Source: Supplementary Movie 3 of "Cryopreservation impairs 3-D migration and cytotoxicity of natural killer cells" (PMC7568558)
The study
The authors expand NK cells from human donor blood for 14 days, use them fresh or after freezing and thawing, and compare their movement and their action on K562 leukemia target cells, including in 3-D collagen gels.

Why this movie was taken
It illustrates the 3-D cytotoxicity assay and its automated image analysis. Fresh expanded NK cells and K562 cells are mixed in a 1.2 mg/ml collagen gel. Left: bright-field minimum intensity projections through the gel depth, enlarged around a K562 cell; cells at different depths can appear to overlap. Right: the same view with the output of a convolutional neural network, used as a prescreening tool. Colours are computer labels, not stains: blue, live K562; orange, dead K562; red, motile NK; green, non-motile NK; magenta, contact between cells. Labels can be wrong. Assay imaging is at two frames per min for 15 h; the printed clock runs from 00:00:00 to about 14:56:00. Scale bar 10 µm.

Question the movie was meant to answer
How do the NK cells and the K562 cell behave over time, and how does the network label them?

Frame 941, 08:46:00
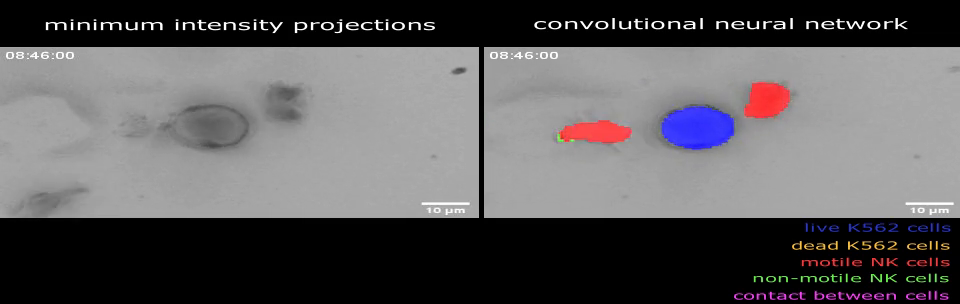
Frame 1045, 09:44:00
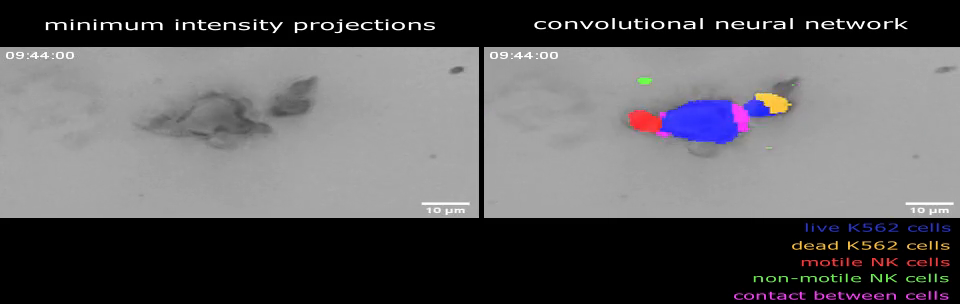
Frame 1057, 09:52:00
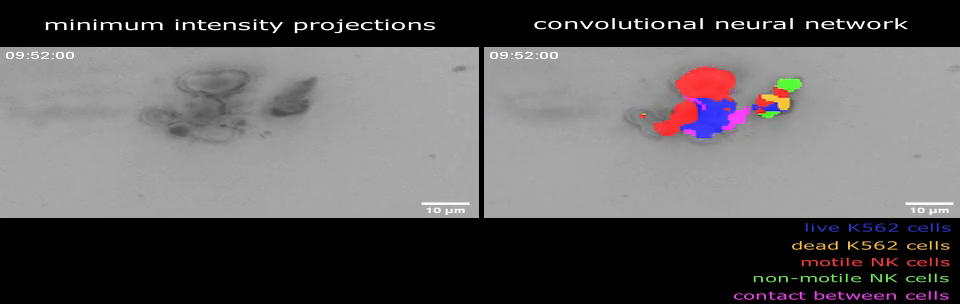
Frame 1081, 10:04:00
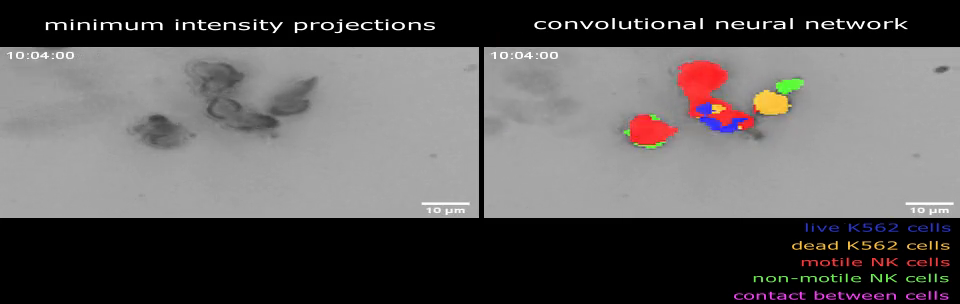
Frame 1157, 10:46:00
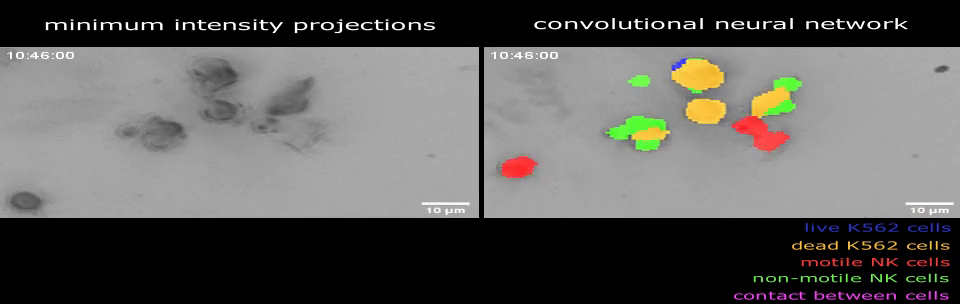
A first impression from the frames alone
The NK cell that stopped beside the target never leaves, keeps a fixed polarity and pales for hours. It crawls in by 08:46, becomes a wedge with its tapered end pointing away from the target by 09:44, and stays in that position to 14:56 while other NK cells keep moving. The network calls its near part dead K562 and its far tip non-motile NK in many frames, and the dead-like call starts by 09:22, before the target collapses. This raises the possibility that the NK cell was itself damaged or dying first, not only stuck afterwards. Failure to detach, exhaustion, injury by lytic contents or attack by another NK cell are possible (inference). The label itself is weak evidence, as it is unreliable here.

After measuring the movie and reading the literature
A crawling immune cell freezes beside its prey
In one movie, one crawling natural killer cell stopped a few micrometres short of a leukemia cell, became nearly rigid before that leukemia cell collapsed, and stayed there for hours while first darkening and then paling; it may have died, but no death dye was used.

This rests on one unlabelled cell, and the test that its main reading needs, a death dye with dyed NK cells, cannot be run on this movie.

What is seen. A cell crawls in from the top at about 08:34-08:41, stops to the upper right of the K562 cell and never leaves. Change in its box falls from about 25 grey levels to 4-5 by 9.1 h and about 3 by 9.5 h. Its similarity to its own image 15 minutes earlier is 0.95 by 9.41 h and later stays at 0.92-0.99 except when another cell passes over. The target collapses at about 09:35-09:43, so the cell is nearly rigid 10-30 minutes before. Its tapered tip forms after the stop, so it is not a crawling polarity kept from before. It darkens until about 10.2 h, then falls to 0.48 of that peak, while other remains keep 0.80-0.94.

What speaks against death. The final density is only about 18% below the arrival value, so much of the paling undoes the darkening. Small changes continue to 10.8 h, partly from debris beside it. Most fresh cells in this assay are non-motile. I therefore put death by the end at about 0.55, and onset before target collapse at about 0.35.

What speaks against a role of the target. A pale gap of about 3-5 micrometres separates the cell bodies before collapse. Projection cannot lengthen a lateral gap, although a faint tether is possible. In Movie 1, 6 of 6 checked arrests on the fresh side lie about 69 micrometres or more from large K562-like objects. None repeats the full sequence; their dimming from peak is about 20-33% in the four viewed closely, against 52% here. "Failed to detach" is poorly supported, and no attacking cell is seen at 08:46-09:20. The network's dead-K562 label flips from frame to frame.

The source paper gives motile fractions and K562 death, but no passage I read describes a motile NK cell freezing or dying. I viewed Figs 2-4; supplementary figures were read as legends only. The nearest paper I opened is a single-cell abstract on activation-induced NK death; NK arrest in collagen is also known. What is left as new is the order of events in one cell. Cause and mechanism are untested.

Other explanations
1. Live arrest or quiescence (about 0.35): for, common in this assay and freezing in Movie 1 is target-free; against, irregular fixed outline and fall from peak density.
2. Failed detachment or prolonged synapse (about 0.04): no visible contact before collapse; a projection cannot lengthen a lateral gap, but a faint tether is not excluded.
3. Injury by its own lytic contents (about 0.03): same objection; under 5% of NK cells autolyse during engagement. Counted inside death.
4. Attack by another NK cell (about 0.05, inside death): none is seen touching it at 08:46-09:20 in the frames viewed.
5. Death triggered by an earlier target contact: possible; its history before 08:34 lies outside the crop.
6. Target debris mistaken for a cell: rejected, it crawls in before the target changes.
7. Focus or contrast as cause of paling: may contribute (others lose 6-20%) but does not account for the fall to 0.48.
8. Chance nearness to a kill: not excluded; the movie was chosen for its kill.

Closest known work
Nearest opened: PMC3991275 (a meeting abstract): single-cell time-lapse, an Fc-modified antibody increased activation-induced NK cell death, independent of serial killing. Same: individual NK cells dying in a target assay; differs: antibody-coated targets, no collagen, death reported there and only inferred here.
PMC6650390 (by keyword): NK cells in collagen alternate random movement, directed migration and arrest. Same: arrest; no death passage found.
PMC8330931 (by keyword): protection from autolysis, under 5% autolysis during engagement, cites NK fratricide; differs: linked to degranulation.
PMC8008054 (by keyword): states that failed detachment prolongs engagement. PMC2980494: no matching passage.
Left as new: only the order of events in one cell, near-rigid before a target that it does not visibly touch collapses.

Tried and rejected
Network labels as a death clock: they flip between red and orange. Right-hand speck for drift: tracked poorly. First search of Movie 1 without drift correction gave over 100 false new static objects on the fresh side; replaced (a check versus 22). Low-threshold gap: blur merges the cells; core threshold used. My earlier wording that the Movie 1 cells do not pale was too simple: from peak to end, the four viewed in short steps change by about 20, 31, 33 and 23% (8.6 of 10.8, 7.9 of 11.4, 9.7 of 14.4, 11.6 of 15.1), and peaks may include passing cells.

